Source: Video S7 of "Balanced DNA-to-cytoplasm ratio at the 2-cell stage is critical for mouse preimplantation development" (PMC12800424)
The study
The authors change cell size and ploidy in parthenogenetic mouse embryos (Sr2+-activated oocytes, no sperm) and test how the DNA-to-cytoplasm (D/C) ratio affects early development. A normal diploid embryo is set at a relative D/C ratio of 1.0.

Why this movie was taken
It belongs to a series in which the ratio is halved at different times. Here (2S-D/C0.5), in early S phase of the 2-cell stage (17-19 h post-activation, hpa), one blastomere of a diploid embryo was enucleated and electrofused with the other, giving one cell with one nucleus. Two such embryos are shown, one per row; the row labels were added by the authors. Left: bright field, a single slice near mid-embryo, showing cell outlines. Right: histone H2B-EGFP (white; chromatin), a Z-projection. Spinning-disk confocal, 20x. The clock is in hpa (h:min), 30:05 to 50:05; 81 frames, so about 15 min apart. Scale bar 20 µm.

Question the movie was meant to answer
How do the chromatin and the cell behave through the second mitosis when the D/C ratio is halved early in the 2-cell stage?

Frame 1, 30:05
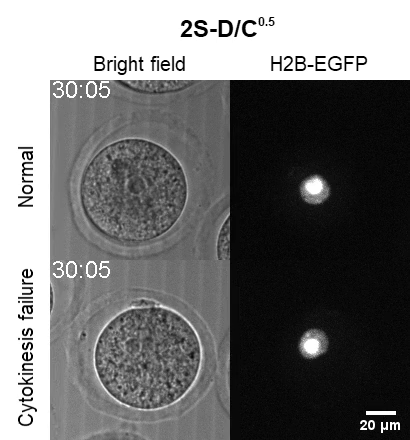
Each embryo is a single large cell inside its zona pellucida, carrying one diploid nucleus in roughly the cytoplasm of a whole egg. Normally that cytoplasm would be shared by two blastomeres, each with its own nucleus; removing one nucleus and fusing the cells halved the D/C ratio. The cell is therefore about the size of a one-cell embryo (about 70 µm across) but is in its second cell cycle. In mouse, the 2-cell stage includes the major activation of the embryonic genome and a long G2. The mitosis that follows uses a spindle built without centrioles, which must separate the chromosomes and position the cleavage furrow. The experiment asks whether this still works when one genome serves twice the usual cytoplasm.

Both cells are now in interphase, probably G2 given the hours since early S phase. H2B-EGFP fills one round nucleus, about 20 µm wide, with no separate condensed chromosomes, and the cells are smooth and unfurrowed. An intense H2B-EGFP mass lies off-centre in each nucleus, perhaps histone or chromatin gathered at a nucleolar precursor body, though saturation and projection hide its structure. The authors' labels foretell different cytokinesis outcomes, but the two embryos show no clear difference in cell-cycle state yet.

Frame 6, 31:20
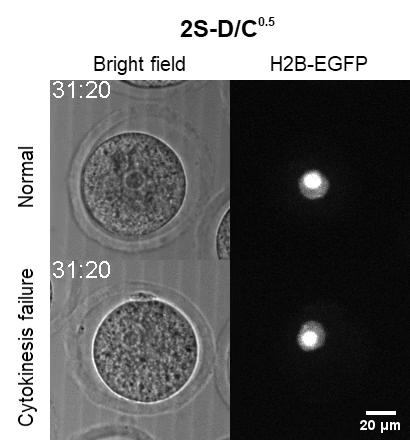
Both cells stay in interphase for these 75 minutes. H2B-EGFP still fills a single round nucleus with a smooth edge, no chromosomes condense, and neither cell surface furrows. In normal mouse embryos the second-cycle G2 lasts many hours, so this quiet stretch is expected. It shows no mitotic entry yet, but cannot say whether the halved D/C ratio changes the timing, since there is no control here.

The intense H2B-EGFP mass keeps its size and its place within each nucleus, and it overlaps a smooth, round body in bright field, clearest now in the upper embryo. That supports the earlier guess of a large nucleolus-like body over the start of chromosome condensation, which should spread and change over this time. The tagged histone is probably concentrated in or around it, perhaps as excess not built into chromatin, though the projection cannot separate the two. The embryos still cannot be told apart by their cell-cycle state.

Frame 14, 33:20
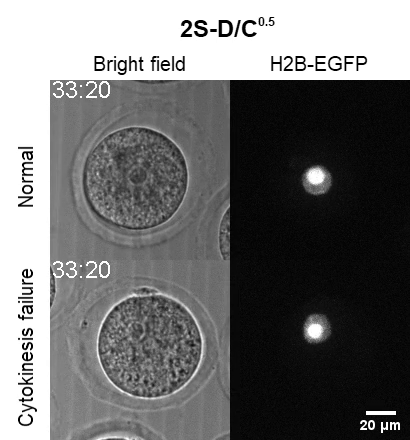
Both cells remain in interphase two hours on. H2B-EGFP still fills one round nucleus without condensing into chromosomes, the nucleolus-like body persists in bright field, and neither cortex furrows. In the authors' separate movie, a normal diploid embryo entered its second mitosis by 32:00 and had four cells by 32:45, so both of these cells are already late beside it. Halved D/C ratio or stress from fusion could explain the wait, and one control embryo cannot choose between them. The intense H2B-EGFP mass looks slightly smaller in both nuclei, but saturation and bleaching could explain that, so I would not read it as chromatin remodelling.

The embryos do differ in where the nucleus sits. In the upper cell it stays close to the centre. In the lower cell it remains about 14 µm off-centre in this view, against a cell radius near 35 µm, toward the small flattened body beneath the zona. A steady offset suggests no strong net centring over this period, though depth is not visible here. If the spindle forms where the nucleus now lies, it could begin closer to one side of the cortex, a guess to test at mitosis.

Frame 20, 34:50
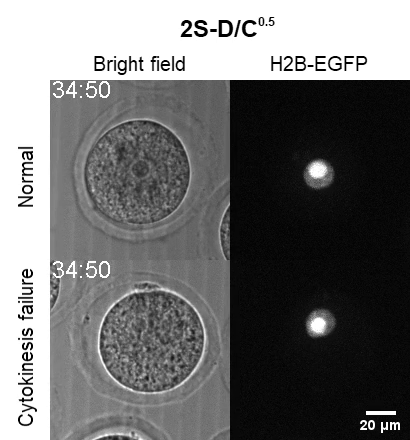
Both cells are still in interphase 90 minutes later, with no sign of mitotic entry. H2B-EGFP fills one smooth, round nucleus in each, without condensed chromosomes, and the intense mass keeps its place inside. That stability weakens the idea that its slight apparent shrinkage earlier marked chromatin remodelling. The lower cell's nucleolus-like body has become hard to see in bright field, but its nucleus is unchanged in H2B-EGFP, so it has probably left the single focal slice rather than dissolved as nucleoli do at mitotic entry.

Nuclear position also holds. The upper nucleus stays close to the cell centre, and the lower one remains about 14 µm off-centre as each embryo drifts slightly as a whole. The cytoplasm is therefore probably holding each nucleus in place, by cytoskeletal support or simple crowding, with no net centring in this view. Whether the lower cell's offset carries over to its spindle can only be judged once mitosis begins.

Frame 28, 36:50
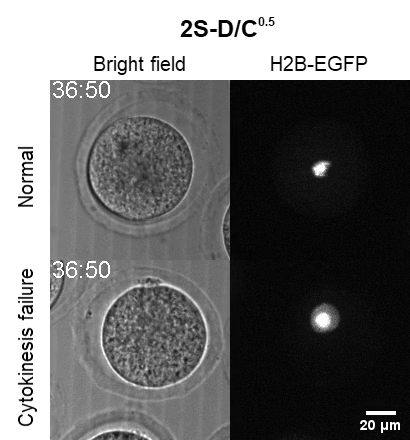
The upper cell enters mitosis, and its nuclear envelope breaks down between 36:35 and 36:50, nearly five hours after a diploid control embryo in the authors' separate movie. H2B-EGFP stops filling a round nucleus and marks a compact, irregular cluster about 12 µm across with a projecting arm. This is probably prometaphase, with chromosomes gathering on a forming spindle. The nucleolus-like body is gone from bright field, and a faint H2B-EGFP haze jumps up through the cell, as expected if unincorporated histone escapes once the envelope opens.

Entry had a slower prelude. The intense mass dimmed over roughly the preceding hour, mostly in its last 30 minutes, while the nucleus stayed round. The rest of the nucleus dimmed too rather than brightening, and the cytoplasmic haze did not rise until the envelope opened. The mass was therefore not simply spilling histone into the nucleoplasm or cytoplasm; loss of tagged histone or a shift in the nucleus's depth are both possible. General bleaching is unlikely, since the lower cell's mass stayed bright.

The chromosomes lie near the cell centre, where the nucleus had been. The lower cell remains in interphase, its nucleus still about 13 µm off-centre, so the two now differ in timing. Neither has furrowed.

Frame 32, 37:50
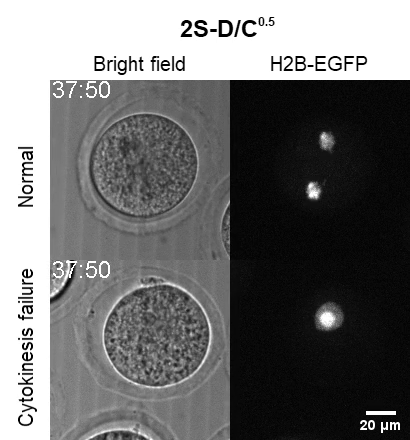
The upper cell aligns its chromosomes and separates them into two sets. The prometaphase cluster loosens and turns, then flattens by 37:35 into a roughly 20 µm metaphase plate near the cell centre. By 37:50 two H2B-EGFP masses lie about 34 µm apart, roughly perpendicular to the plate and on either side of the centre. The halved D/C ratio has therefore not stopped this cell from building a working bipolar spindle. From envelope breakdown to anaphase took about 45-75 minutes. The sets parted at 2 µm/min or more, probably by pulling toward the poles plus spindle elongation.

A faint thread beside one set, on the side facing the other, may be a trailing chromosome arm or lagging fragment; one frame cannot decide. The cortex has not furrowed, so cytokinesis is untested.

The lower cell remains in interphase with its nucleus off-centre. Its nucleolus-like body is visible again in bright field, supporting the view that it had only left focus.

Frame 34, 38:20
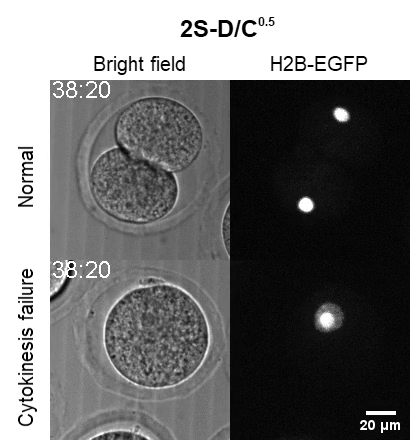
The upper cell completes its furrow and exits mitosis, so in this embryo the halved D/C ratio has blocked neither segregation nor cleavage. By 38:05 a deep furrow cuts midway between the chromosome sets, across their axis, and by 38:20 two near-equal daughters have smoothed and rounded. Probably the anaphase spindle activated RhoA at the equator, driving an actomyosin ring; whether abscission is complete cannot be seen.

The sets move from about 34 to 61 µm apart in 15 minutes, then slow, reaching about 64 µm at 38:20. Spindle elongation probably drove this, with cell separation adding to it. They compact into bright, smooth-edged masses, then round up, fitting telophase with nuclei about to reform, about 14 µm outward of each daughter's centre. The faint thread is still a dim trace trailing the same set at 38:05 and cannot be seen by 38:20, so it was more likely a trailing arm drawn in late than a lost fragment. Each daughter is about the size of a normal 2-cell blastomere, one division late.

The lower cell stays in interphase. Its intense H2B-EGFP mass looks slightly smaller, possibly the prelude seen in the upper cell.

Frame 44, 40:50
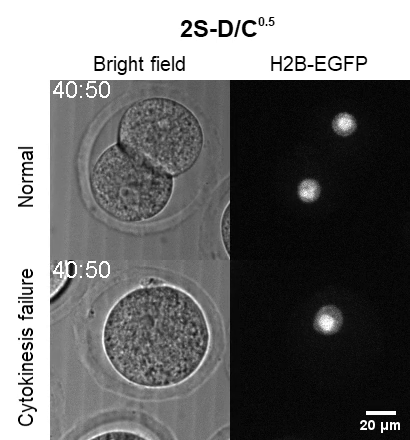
The upper embryo's daughters rebuild interphase nuclei and return to interphase. Each compact telophase mass, about 10 µm wide, swells within 45 minutes, then grows more slowly to about 16 µm. H2B-EGFP meanwhile loosens from uneven bright clumps into a dimmer, more even disc. This is probably chromatin decondensing inside a re-formed envelope that expands by importing protein, and small round bodies in the lower daughter's nucleus suggest nucleoli are reassembling. From about 39:05 the nuclei also move inward, closing from about 65 to 50 µm apart, probably carried by microtubules toward each daughter's centre. The daughters seal the gap between them into a flatter contact, probably through adhesion. Each has one nucleus, with no visible fragments, but still twice the cytoplasm usual for this cycle.

The lower cell remains in interphase, four hours after the upper cell's envelope breakdown. Its intense mass is slightly softer but no smaller, so the apparent shrinkage at 38:20 was not a prelude to prompt mitosis. Its cytokinesis remains untested.

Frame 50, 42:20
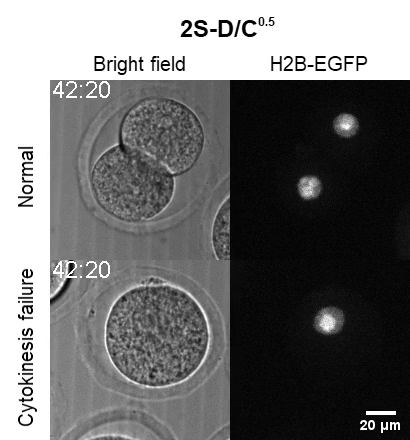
Both embryos stay in interphase, and the main change is that the upper embryo's nuclei have nearly finished rebuilding. Each daughter nucleus is now only slightly wider, about 17 µm, and the pair closes only from about 50 to 48 µm apart. Expansion and inward movement have therefore both slowed, with each nucleus still several micrometres outward of its daughter's centre. H2B-EGFP remains patchy, with a small bright focus in the upper daughter, perhaps chromatin or histone gathering around a nucleolar body. No chromosomes condense, and the daughters keep their broad contact, so the cleavage has held for four hours.

The lower cell still shows no mitotic entry, 5.5 hours after the upper cell's envelope breakdown. Its nucleus stays round, about 20 µm wide, and its intense mass persists. The same nominal D/C ratio thus accompanies very different timing, probably reflecting embryo-to-embryo variation or damage from manipulation. The nucleus is now about 10-11 µm off-centre, down steadily from about 14 µm at 35:00. A slow centring, near half a micrometre per hour, is therefore under way in this view, perhaps driven by microtubules or cytoplasmic stirring.

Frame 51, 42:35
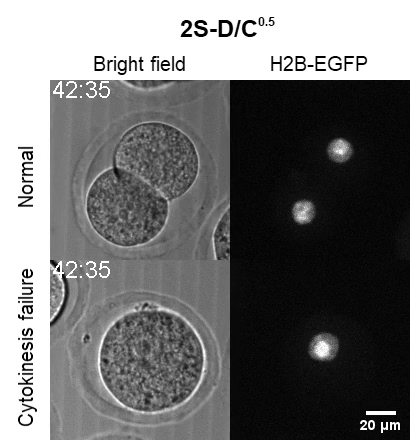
Both embryos stay in interphase over these 15 minutes, with no visible biological change. Cells, zonae and neighbouring embryos all shifted together, so the nuclei's displacement is movement of the whole field rather than migration through the cytoplasm. Relative to their own cells they held still: the upper embryo's nuclei remain about 48 µm apart, and the lower cell's nucleus remains about 10 µm off-centre, within measurement error of before. Fifteen minutes is too short to show the slow centring seen over the preceding hours.

H2B-EGFP still fills smooth, round nuclei, patchy in the two daughters and with the intense mass persisting in the lower cell, so no chromosomes are condensing. The daughters keep their broad contact, and the lower cell's cortex is unfurrowed. The lower cell has not entered its second mitosis six hours after the upper cell's envelope breakdown, so its cytokinesis is still untested.

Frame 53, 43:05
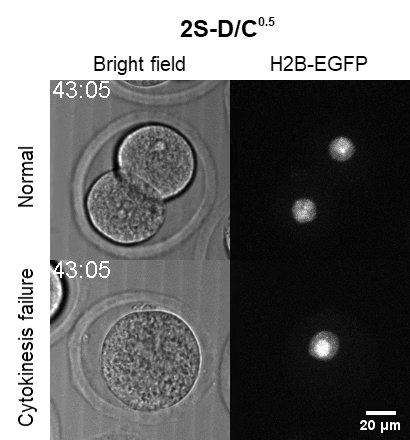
Both embryos remain in interphase over these 30 minutes, with no visible step toward mitosis. H2B-EGFP still fills smooth, round nuclei without condensed chromosomes. The daughter nuclei stay about 48 µm apart, and the lower cell's nucleus stays about 10 µm off-centre, so neither embryo shows a clear change in nuclear position. The cells look slightly smaller and sharper-edged at 43:05, but nuclear width is unchanged, so this is probably a focus shift, not loss of volume.

The new focal plane reveals a small round body within each daughter's nuclear area, strengthening the idea that nucleoli have reassembled. In the upper daughter it lies within a few micrometres of the bright H2B-EGFP focus, consistent with histone or chromatin gathering at a nucleolar body, though one slice cannot be matched exactly to a projection.

The lower cell keeps its intense mass, showing none of the dimming that preceded envelope breakdown in the upper cell. More than six hours after that event it is still uncleaved, with its second mitosis still to come.

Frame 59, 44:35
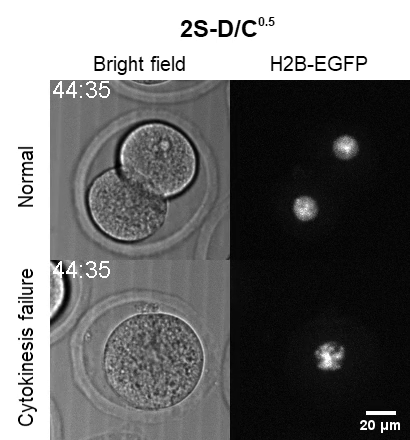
The lower cell finally begins mitosis, condensing its chromosomes between 44:20 and 44:35, nearly eight hours after the upper cell. H2B-EGFP stops filling a smooth nucleus and resolves into thick, irregular clumps with gaps. The clumps still span the full 20 µm of the former nucleus, and no H2B-EGFP haze has spread into the cytoplasm, so this is probably late prophase with the envelope still largely closed. The upper cell showed haze and a 12 µm cluster in its first mitotic frame; a later moment was caught there. The intense mass stayed bright until 44:20 and then lost its round outline within one frame, leaving a bright central clump. The hour-long dimming seen in the upper cell is therefore not a necessary prelude.

The nucleus also moved inward beforehand, from about 9 µm off-centre at 43:50 to about 6 µm at 44:20, much faster than its earlier slow centring; the chromosomes now lie roughly 4 µm off-centre. Cytoskeletal changes near mitotic entry may drive this. It weakens my earlier idea of a strongly eccentric spindle, at least in this view. The cortex is unfurrowed.

The upper embryo's daughters remain in interphase, with smooth nuclei still about 49 µm apart.

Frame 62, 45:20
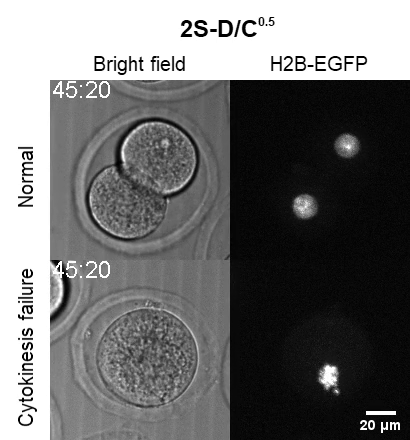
The lower cell opens its nuclear envelope and gathers its chromosomes, but has not yet aligned them into a clear metaphase plate. Between 44:35 and 44:50 H2B-EGFP haze first jumps through the cytoplasm, so this is when the envelope breaks down, and the spread clumps collapse into a compact mass about 10 µm wide near the cell centre. Motors and growing microtubules probably drive this collapse, which resembles the upper cell's early cluster. The mass then loosens into an irregular group, and by 45:20 a small H2B-EGFP spot lies apart from it, probably an unaligned chromosome. The upper cell's chromosomes were also still in a loose cluster 30-45 minutes after breakdown, so alignment is not yet late, though the detached spot has no counterpart there.

The chromosomes also move about 12 µm off-centre in 30 minutes, to the side opposite the nucleus's earlier offset. That revives the eccentric-spindle idea I had weakened, but it is not inherited nuclear position. Unbalanced forces on the spindle are one guess; rotation of a depth offset is another. The cortex is unfurrowed.

The upper embryo's daughters remain in interphase.

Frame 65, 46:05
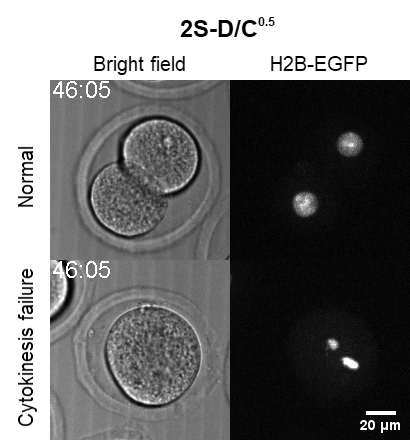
The lower cell starts anaphase between 45:50 and 46:05, so its spindle can also part chromosomes at the halved D/C ratio. Chromosomes stayed detached from the main group at 45:35, then rejoined or became hidden in a ragged mass by 45:50; no clear side-on plate was caught. Breakdown to anaphase took about 60-90 minutes, overlapping the upper cell's 45-75, so mitosis was at most modestly longer despite the ragged alignment.

Two H2B-EGFP sets now lie about 17 µm apart. One is bar-shaped and bright, the other smaller and dimmer, with a faint speck beside it. Unequal segregation or a lagging chromosome is possible, but spindle tilt or depth could also produce this.

The chromosomes stayed about 12-14 µm off-centre until 45:50; the midpoint between the sets is now about 5 µm off, so the eccentricity has partly corrected in this view. The cortex flattens on one side, roughly facing the spindle midzone, perhaps early equatorial contraction, but no furrow has ingressed.

The upper embryo's daughters remain in interphase.

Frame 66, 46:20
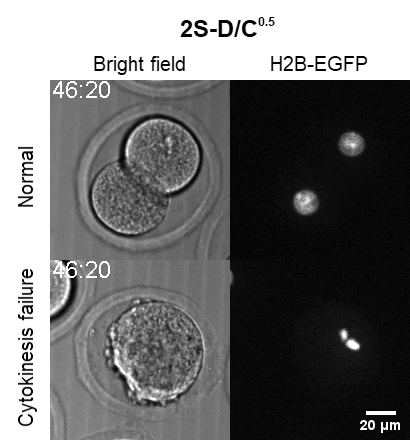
The lower cell attempts cytokinesis, but its contraction is broad and lopsided. The side that had flattened now bears many small blebs and a shallow notch, while the opposite cortex stays smooth, and no furrow crosses the cell. The active side roughly faces the spindle's equator, so anaphase has probably switched on cortical contractility without focusing it into a narrow ring. Blebs form where pressure lifts membrane off weakened cortex. Cell damage could also cause blebbing, but its onset right after anaphase favours misdirected cytokinesis.

The H2B-EGFP sets close from about 17 to 9 µm apart, whereas the upper cell's sets nearly doubled their spacing at this stage. Spindle elongation may have failed, letting the sets fall back together, though spindle tilt could shorten the projected distance. Their midpoint lies about 10 µm off-centre, away from the blebs, perhaps pushed by cytoplasmic flow. The smaller set is brighter now, so its earlier dimness was probably partly depth; unequal segregation remains possible.

The upper embryo's daughters remain in interphase.

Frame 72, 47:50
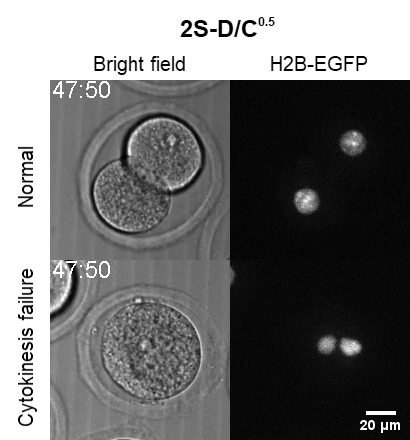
The lower cell fails cytokinesis and leaves mitosis as one cell with two nuclei. Its contraction sharpens at 46:35-46:50 into a one-sided notch, so the cortex did form a partial furrow, but the opposite side never ingresses. Blebs disappear by 47:05, the notch relaxes into a flat side over the next 15-30 minutes, and the cell is nearly round by 47:50. Probably contractility faded as mitosis ended, before a complete ring could close. This reversal also makes lethal damage an unlikely cause of the blebbing.

The compact H2B-EGFP sets swell and dim into smooth bodies 12-14 µm across, as nuclei re-form and chromatin decondenses. Their centres spread from about 9 to 16 µm apart in step with this swelling, so the growing nuclei probably push apart rather than the spindle resuming elongation. That is still far short of the upper cell's 62 µm, supporting poor spindle elongation and perhaps a weak furrow signal. One nucleus stays larger and brighter, so unequal segregation remains possible.

The upper embryo's daughters remain in interphase. Both embryos now hold two nuclei in similar total cytoplasm; only the partition differs.

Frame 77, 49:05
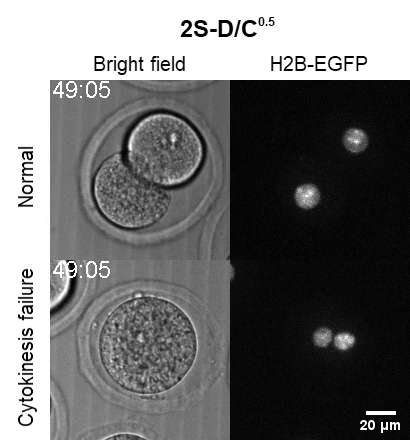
The lower cell settles into interphase with two nuclei sharing one cytoplasm, and its failed cleavage is not rescued: the cortex stays smooth and round, with no new furrow or blebbing. The nuclei draw from about 16 to 15 µm apart, mostly after 48:35, leaving only a narrow gap. Microtubule-based centring could push them together, though slight rotation would look the same; no fusion is visible. A small round body in bright field moves with the dimmer nucleus, so a nucleolus-like body has probably re-formed there.

The brighter nucleus becomes rounder, and both are now about 13-14 µm wide. Their near-equal size weakens the case for unequal segregation. The brightness difference remains, but the upper embryo's undividing nuclei also drift apart in brightness by a similar amount, so depth alone could produce it. Three hours after anaphase the lower nuclei are smaller than the upper embryo's were at that stage (about 16 µm). Perhaps close neighbours share a limited supply of importable protein or membrane, but nothing here reports import.

The upper embryo's daughters remain in interphase, their nuclei about 50 µm apart.

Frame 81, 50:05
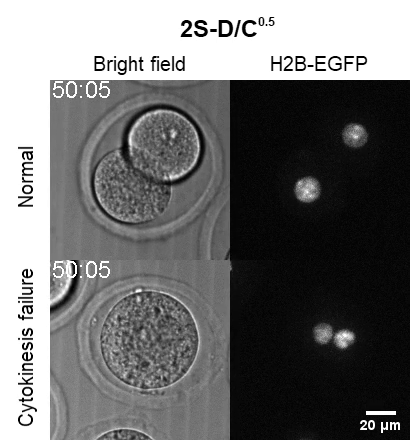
Both embryos stay in interphase to the end of the movie. The lower cell's two nuclei remain about 15 µm apart and 13-14 µm wide, separate and without condensed chromosomes, while the cortex stays round and unfurrowed. Four hours after anaphase its cytokinesis failure has therefore not been reversed. The slight approach of the nuclei has stopped, so neither continued centring nor fusion is supported. They also still lag the roughly 17 µm the upper embryo's nuclei reached by a similar stage, as if import or chromatin decompaction were limiting their growth. The upper daughters keep their contact and single nuclei, about 49 µm apart, more than 12 hours after anaphase.

At the same nominal D/C ratio, both spindles parted chromosomes, but only one cell cleaved. Cytokinesis, probably through short spindle elongation and a weak or misplaced furrow signal, appears the more fragile step. With one embryo of each kind and no control, the movie cannot show how often halving the ratio causes failure. The binucleate cell could become tetraploid if its nuclei later share a spindle.

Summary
Each cell begins with one diploid nucleus in about twice the cytoplasm normal for the 2-cell stage. To divide, it must condense its chromosomes, part them on a spindle, and focus cortical contraction between the two sets.

The upper cell stays in interphase until its envelope breaks down by 36:50. It forms a metaphase plate at 37:35, reaches anaphase by 37:50, furrows at 38:05 and has two daughters by 38:20. Its H2B-EGFP sets move more than 60 µm apart, then rebuild single nuclei about 17 µm wide, still in interphase at 50:05.

The lower cell condenses its chromosomes only by 44:35 and opens its envelope by 44:50. Its chromosomes gather raggedly, some detached, and part by 46:05, 60-90 minutes after breakdown, against 45-75 in the upper cell. The sets close from about 17 to 9 µm by 46:20 while one side of the cortex blebs and notches. Probably the short spindle gave a weak or misplaced furrow signal. The notch relaxes, and by 47:50 one nearly round cell holds two nuclei, still separate at 50:05.

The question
The movie answers this partly. At a halved D/C ratio, both embryos condensed their chromosomes and parted them into two sets (37:50; 46:05), so the ratio does not by itself block spindle function. The cell outcome differed: one cleaved into two near-equal, mononucleate daughters (38:05-38:20), while the other formed only a one-sided partial furrow that regressed, leaving a binucleate cell (46:20-47:50, unchanged at 50:05). Cytokinesis therefore looks like the more fragile step. Both divided late: a normal diploid embryo in the authors' separate movie entered its second mitosis by 32:00. The movie cannot show how often failure occurs, whether the ratio rather than fusion or enucleation caused it, or whether segregation was accurate, because there is one embryo per outcome, no matched fusion control and no chromosome count.

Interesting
1. An intense H2B-EGFP mass overlaps a nucleolus-like body in both starting nuclei, is lost at mitosis and does not return at similar strength. A normal diploid 2-cell embryo in the authors' other movie shows several small patches instead, while one-cell embryos show a similar single mass. Perhaps these nuclei keep a one-cell-like nucleolus precursor body holding excess histone; its nature is uncertain, and the upper mass dimmed without brightening the nucleoplasm or cytoplasm. DNA and nucleolar staining, FRAP and lower reporter doses would test this.

2. The lower cell entered mitosis nearly eight hours after the upper, then aligned chromosomes raggedly and failed to cleave. Replication stress or manipulation damage could underlie both delay and failure, but one embryo makes this link weak. DNA-damage staining, checkpoint inhibition and fused controls with restored DNA content would help.

3. In the lower cell, the chromosome sets fell back together, then spread only as the nuclei swelled to 13-14 µm, against about 17 µm in the upper daughters at a similar stage. Poor spindle elongation is moderately likely, though tilt could contribute. In the authors' anillin movie, a haploid blastomere that failed cytokinesis also brought its sets back side by side, with anillin only in patches of cortex. Nuclei competing for imported material is speculative. Imaging tubulin and RhoA activity in 3D, and measuring nuclear volume and import in binucleate cells with widely spaced nuclei, would separate these.

